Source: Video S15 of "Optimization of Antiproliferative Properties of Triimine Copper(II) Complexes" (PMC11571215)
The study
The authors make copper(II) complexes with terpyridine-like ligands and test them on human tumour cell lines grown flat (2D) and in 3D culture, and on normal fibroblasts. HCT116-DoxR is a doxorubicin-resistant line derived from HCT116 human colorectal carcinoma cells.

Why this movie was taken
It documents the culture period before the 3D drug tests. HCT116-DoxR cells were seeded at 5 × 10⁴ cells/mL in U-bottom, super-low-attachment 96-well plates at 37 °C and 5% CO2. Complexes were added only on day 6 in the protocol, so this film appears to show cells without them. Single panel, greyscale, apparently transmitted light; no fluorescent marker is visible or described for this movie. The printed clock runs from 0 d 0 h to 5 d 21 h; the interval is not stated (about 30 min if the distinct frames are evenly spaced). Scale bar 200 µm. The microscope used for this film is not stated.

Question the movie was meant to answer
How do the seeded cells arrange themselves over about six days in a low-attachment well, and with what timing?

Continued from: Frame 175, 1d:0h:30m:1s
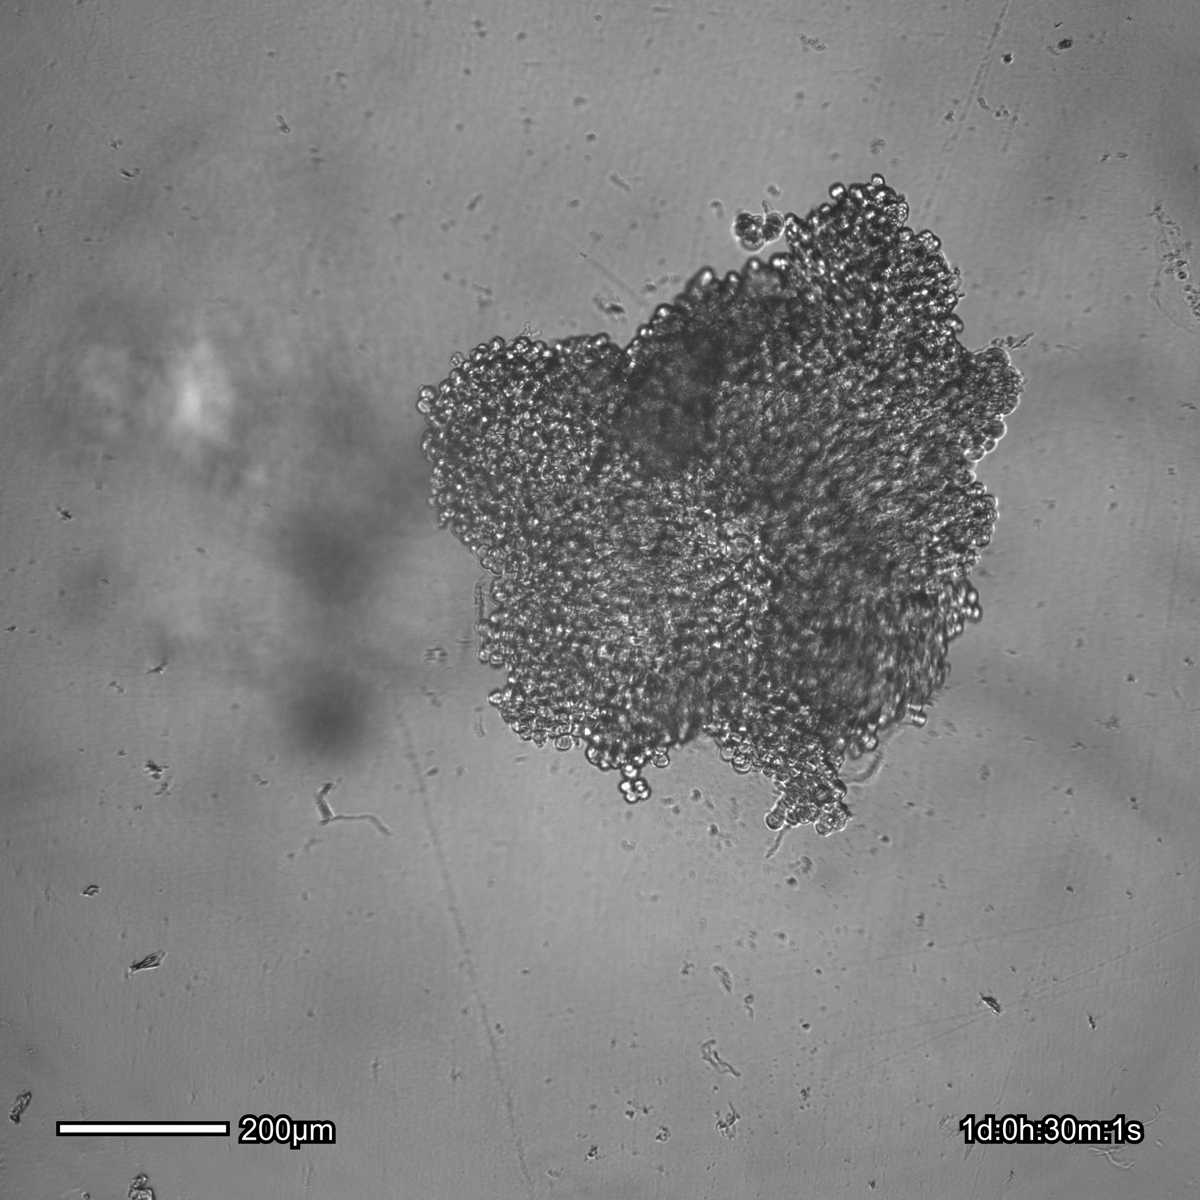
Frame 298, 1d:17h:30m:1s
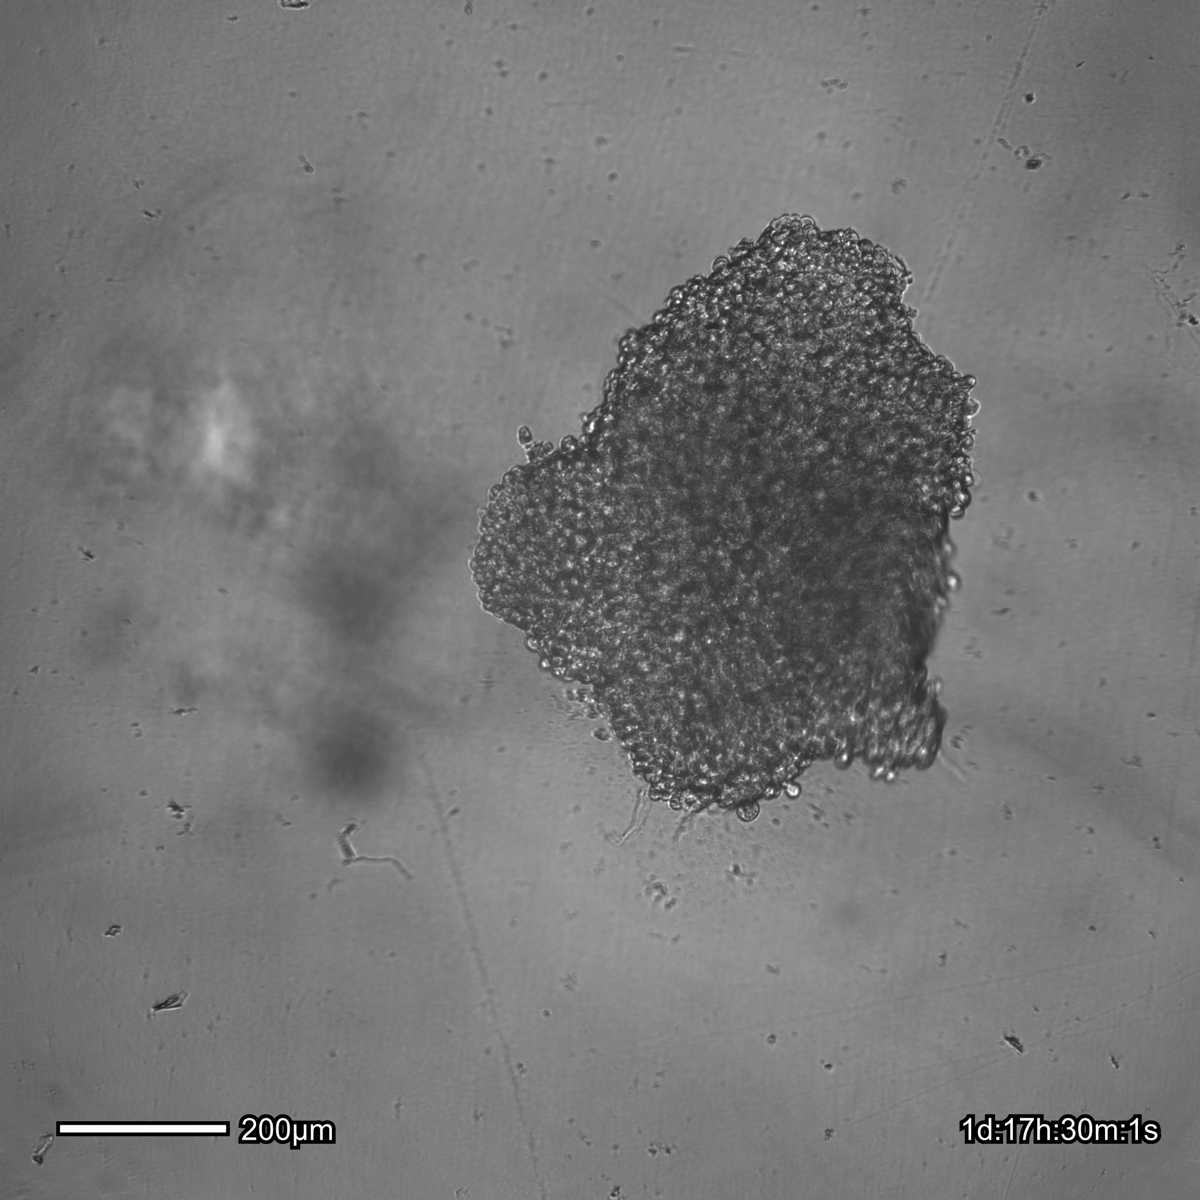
The HCT116-DoxR aggregate is now compacting slowly and thickening rather than gathering inward quickly. Its footprint shrinks about 20% in 17 h (mean width roughly 0.71 to 0.64 mm), about half of it by 6 h on day 1. Between 1 h 30 min and 2 h on day 1 the whole mass turns counterclockwise by roughly 15 to 20°, swinging the left lobe downward. The view jumps in the same half hour, so the plate was probably disturbed; the aggregate turned without breaking up, which shows its lobes are already held together. The cluster outside the upper rim is no longer separate after this turn and has probably been absorbed.

The dense upper pad stays distinct until about 9 h, then blends into a dark zone spreading across the centre and right flank, while the paler, thinner patch fills in. Cells are probably being redistributed into more layers as adhesion and cortical tension act like surface tension. Division could also add cells and darken the mass, but no mitoses can be counted here.

The rim grows smoother along the upper left, and the lower notch becomes shallower. Yet the left lobe and a lower-right foot persist and rim cells remain round, so this tissue relaxes slowly and is still short of a spheroid.

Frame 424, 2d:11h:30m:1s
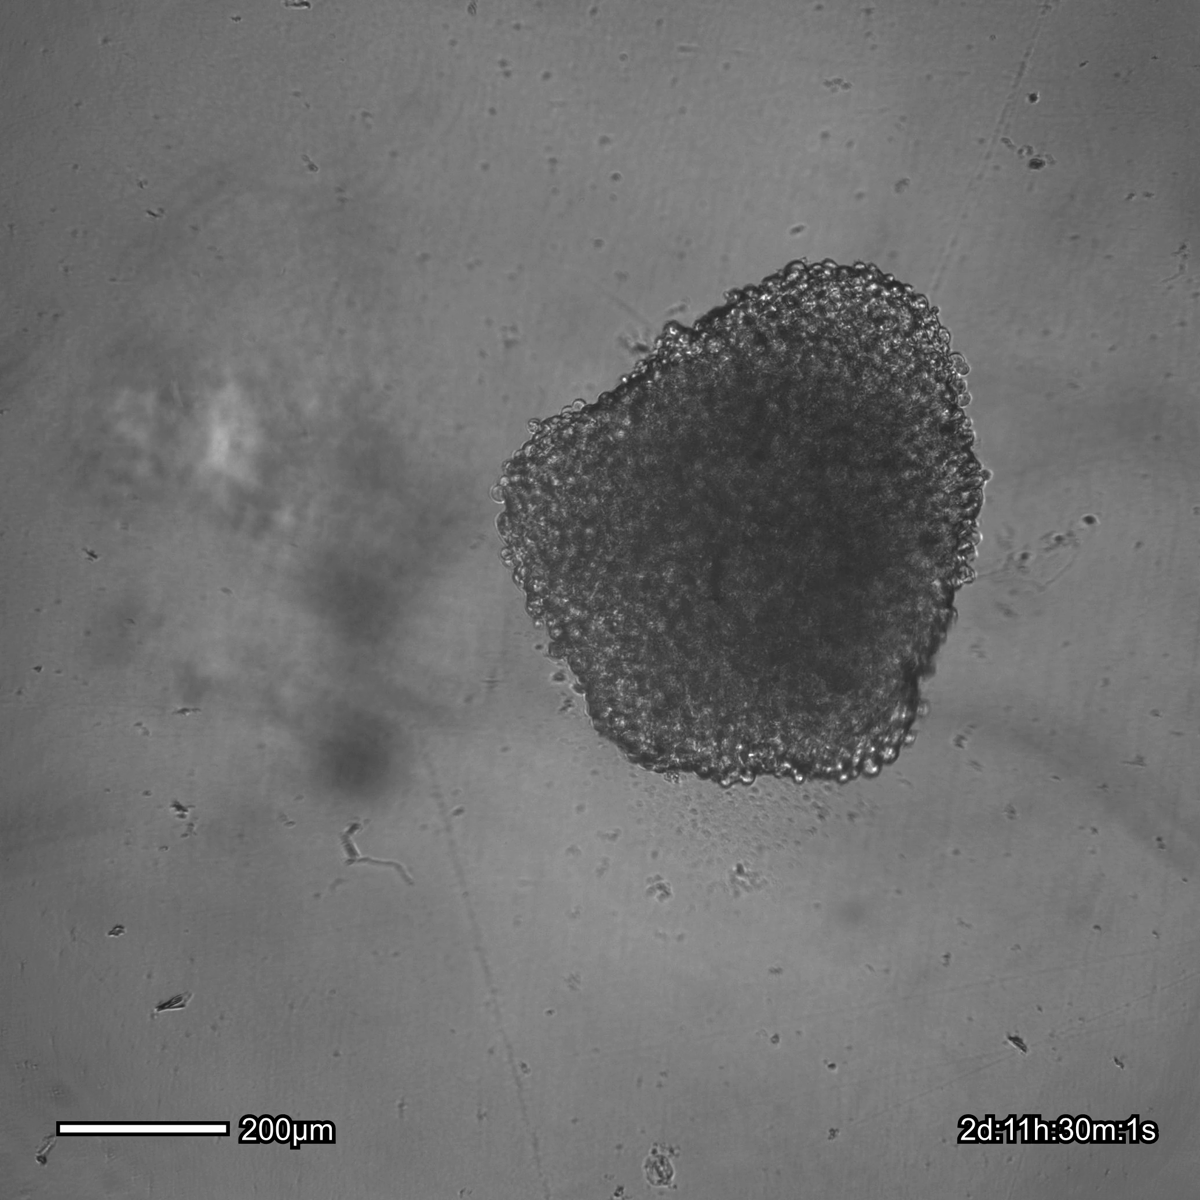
The HCT116-DoxR aggregate is now mainly rounding up, as a cohesive tissue does when it behaves like a viscous drop. Its long axis shortens from about 0.72 to 0.67 mm, with much of the change in the first 6 h, while its short axis stays near 0.57 mm and its footprint falls by about 8%. The notch beside the lower-right foot fills progressively, merging the foot into the lower margin by about 5 h on day 2, and the left lobe becomes a blunt corner. Shortening chiefly along the longer axis favours tissue surface tension, from adhesion and cortical actomyosin, over uniform shrinkage or cell loss.

The dark zone expands into a broad core within a paler rim where single cells remain visible. This probably reflects more stacked layers, perhaps with some proliferation; darkness alone does not show necrosis. Rim cells still bulge as separate spheres and the outline remains blunt-cornered, so the mass is coherent but not yet a smooth spheroid.

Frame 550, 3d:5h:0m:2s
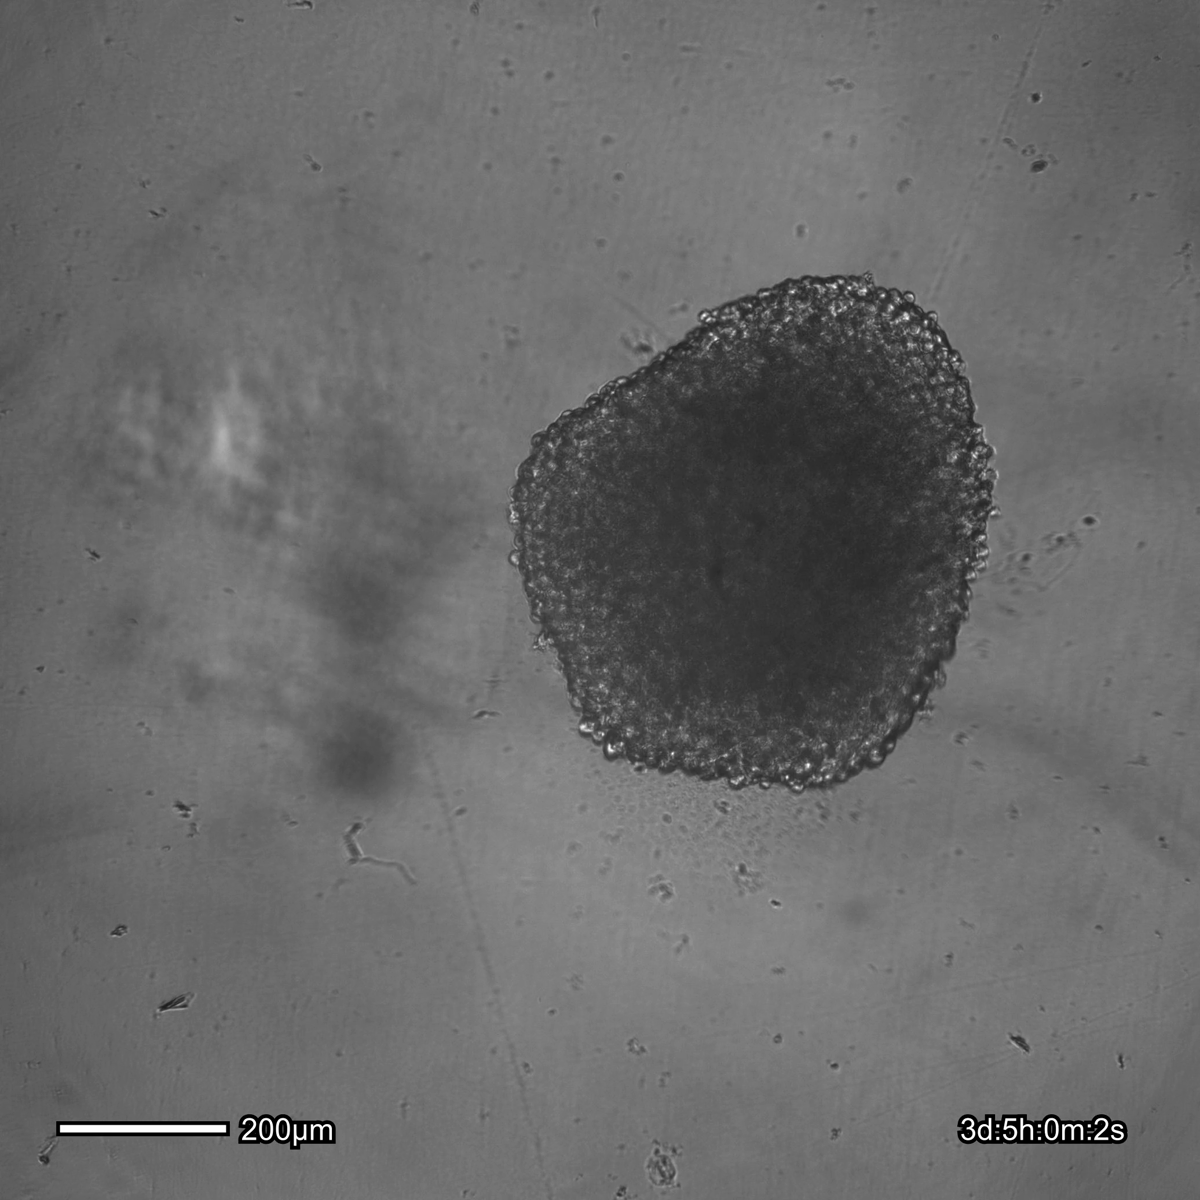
The HCT116-DoxR aggregate has stopped shrinking across its footprint while growing more opaque, so it is probably thickening as its outline slowly relaxes. In 17.5 h its long axis goes only from about 0.67 to 0.66 mm, its short axis stays near 0.57 mm, and its footprint changes by no more than a few percent. Meanwhile the core darkens relative to the surrounding field and spreads toward the left and lower margins, narrowing the paler rim.

Division may now be roughly offsetting compaction, because new cells stacked in depth would darken the core without widening it. Tighter packing could do the same, and neither height nor mitoses can be read here, nor does the core's darkness show that its cells are dying.

The residual dent on the lower-right flank fills by about 17 to 20 h on day 2, and the shallow hollow along the upper left straightens. Tissue surface tension could smooth both, although the flat upper-left side and blunt corners persist. Rim cells still bulge as spheres, so surface cohesion remains less complete than in a tightly compacted spheroid.

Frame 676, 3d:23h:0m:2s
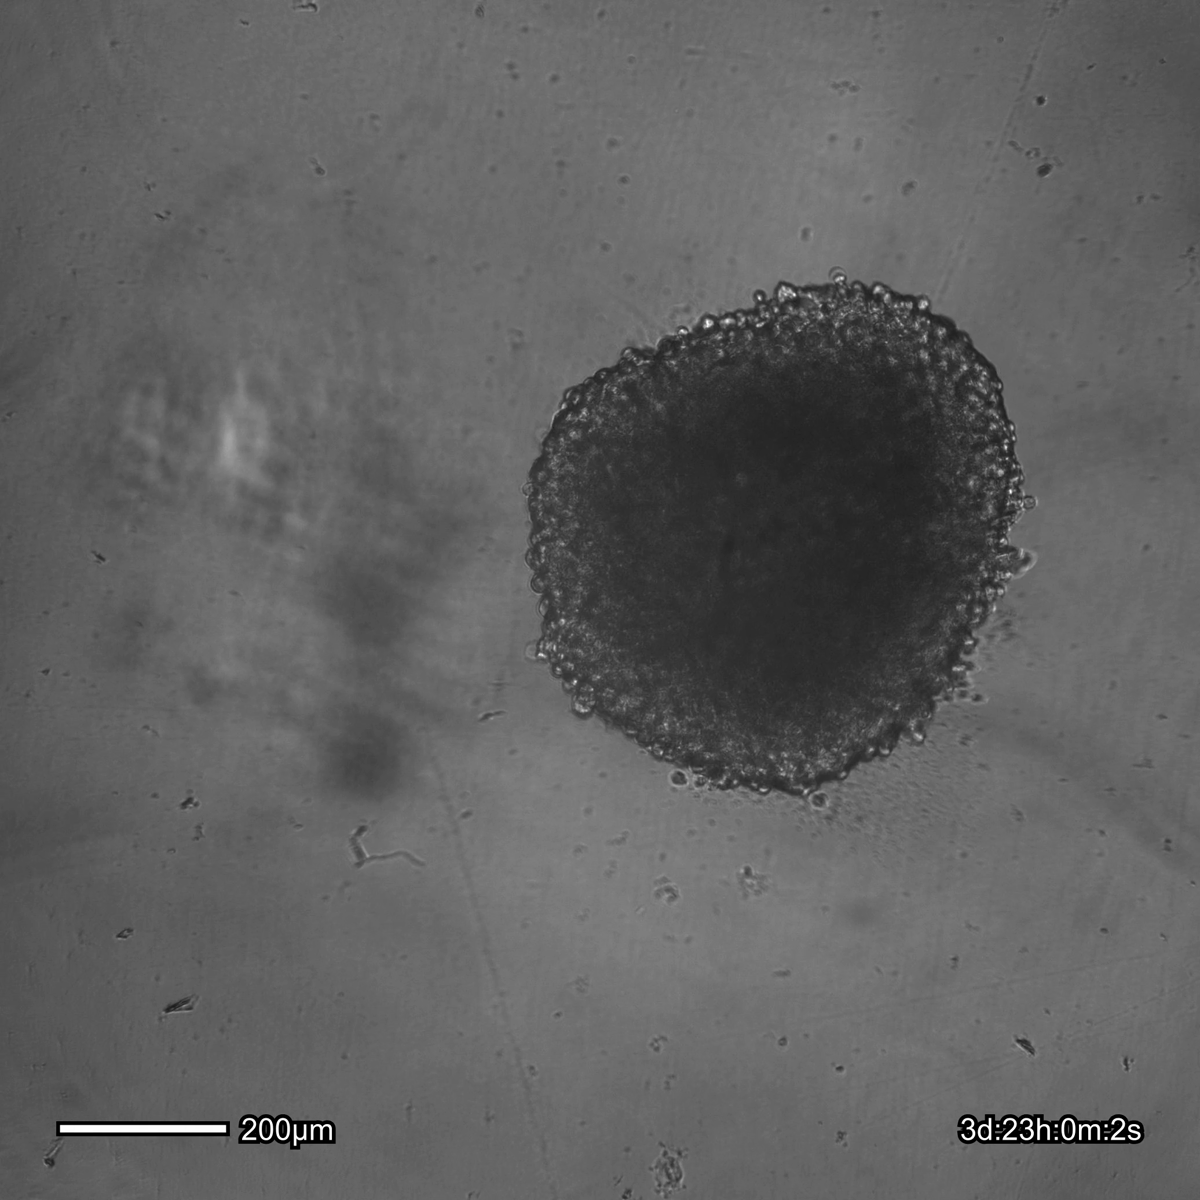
The HCT116-DoxR aggregate has begun to grow in outline while still rounding, so cell addition is probably now outpacing compaction. Over 18 h its footprint rises steadily by about 5%. Its short axis widens from about 0.57 to 0.58 mm while its long axis shortens slightly, from 0.66 to 0.65 mm, as expected when surface tension slowly redistributes cells in a viscous tissue. Flattening could also widen it, but the core darkens slightly relative to the surrounding field, which fits growth better. In mammary epithelial lines, an expanding footprint likewise marks the start of a growth phase after compaction (PMC6361217).

Part of the change in outline is rocking. The mass turns counterclockwise by about 15° between 21 h and 21 h 30 min, then back clockwise by about 20° by 22 h 30 min, too abruptly and reversibly for tissue remodelling. The core's opacity shows nothing about necrosis.

The surface does not seal into a smooth layer: more rounded cells protrude, and by 22 to 23 h a few sit at or just beyond the lower margin, with fragments along the lower-right flank. Loosely held cells rounding for division, or dying cells being shed, could each look like this, so adhesion probably remains weakest at the rim.

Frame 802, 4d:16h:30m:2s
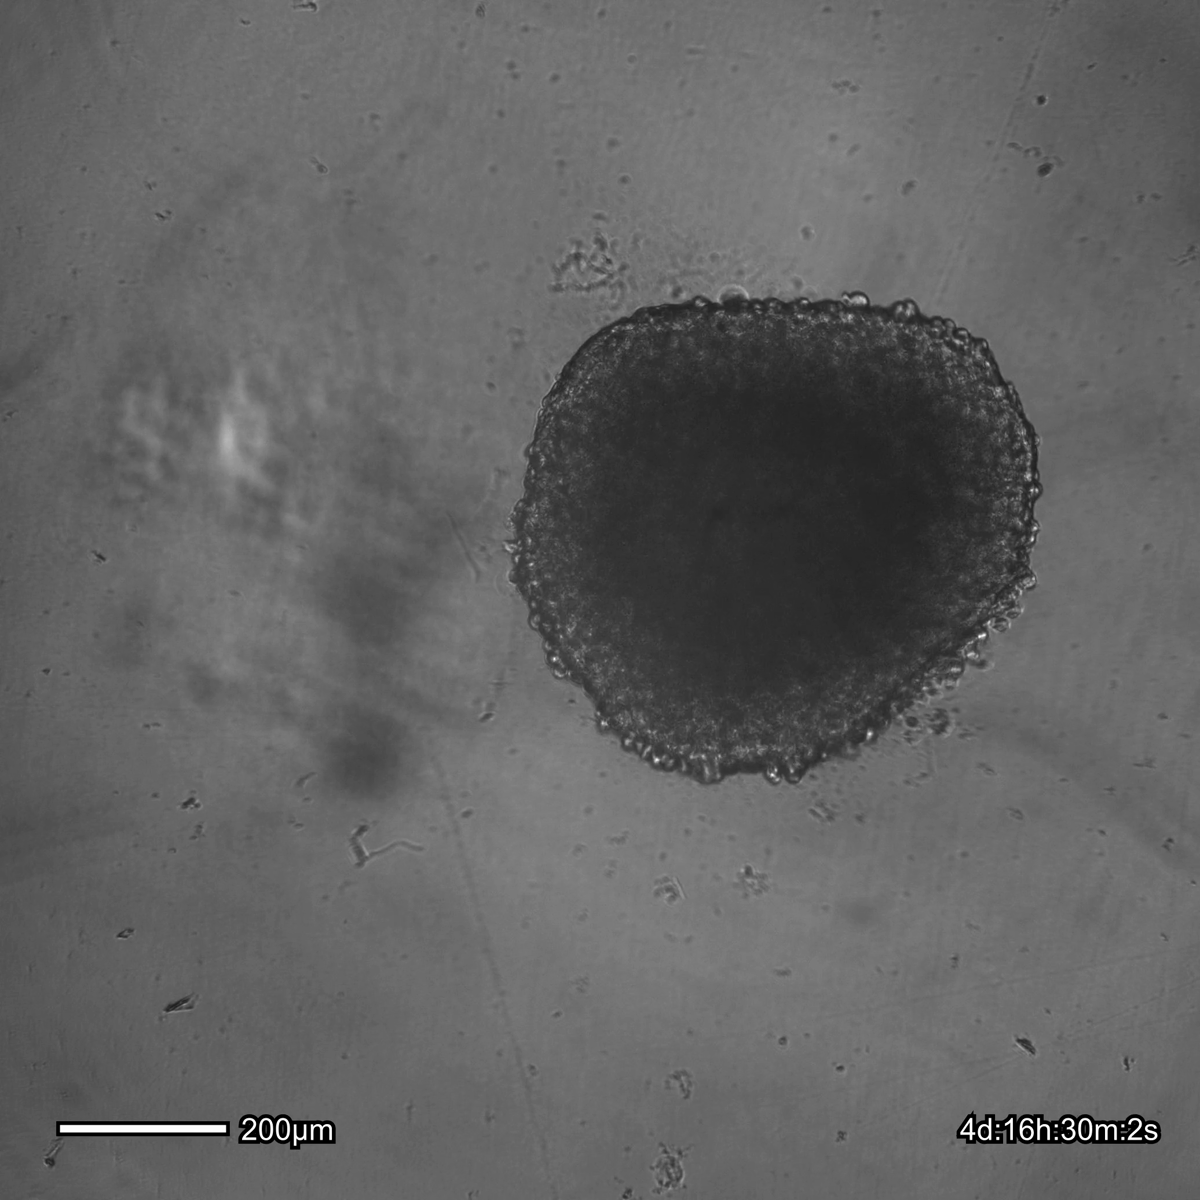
The HCT116-DoxR spheroid turns as one cohesive body while it goes on growing slowly. Its width rises from about 0.60 to 0.64 mm as its height falls from 0.63 to 0.60 mm, and most of this happens within about three hours: the sloping upper-left side becomes a flat top and the lower-right side tilts the same way, while marks on the well stay put. Rim cells keep their order through a clockwise turn of roughly 20°, which explains the new outline better than reshaping does.

Measures that ignore the turn show growth as well. The short axis widens from about 0.58 to 0.60 mm and the footprint gains about 3 to 5%, so cell addition probably still exceeds compaction and loss by a little.

Small fragments collect beyond the upper-left margin from about 7 h on day 4, and others persist at the lower right. Shed, dying cells are a likely source, but debris could also have been moved there. The upper-left rim looks smoother, suggesting tighter surface packing, while rounded cells still protrude elsewhere. The opaque core reveals neither necrosis nor division.

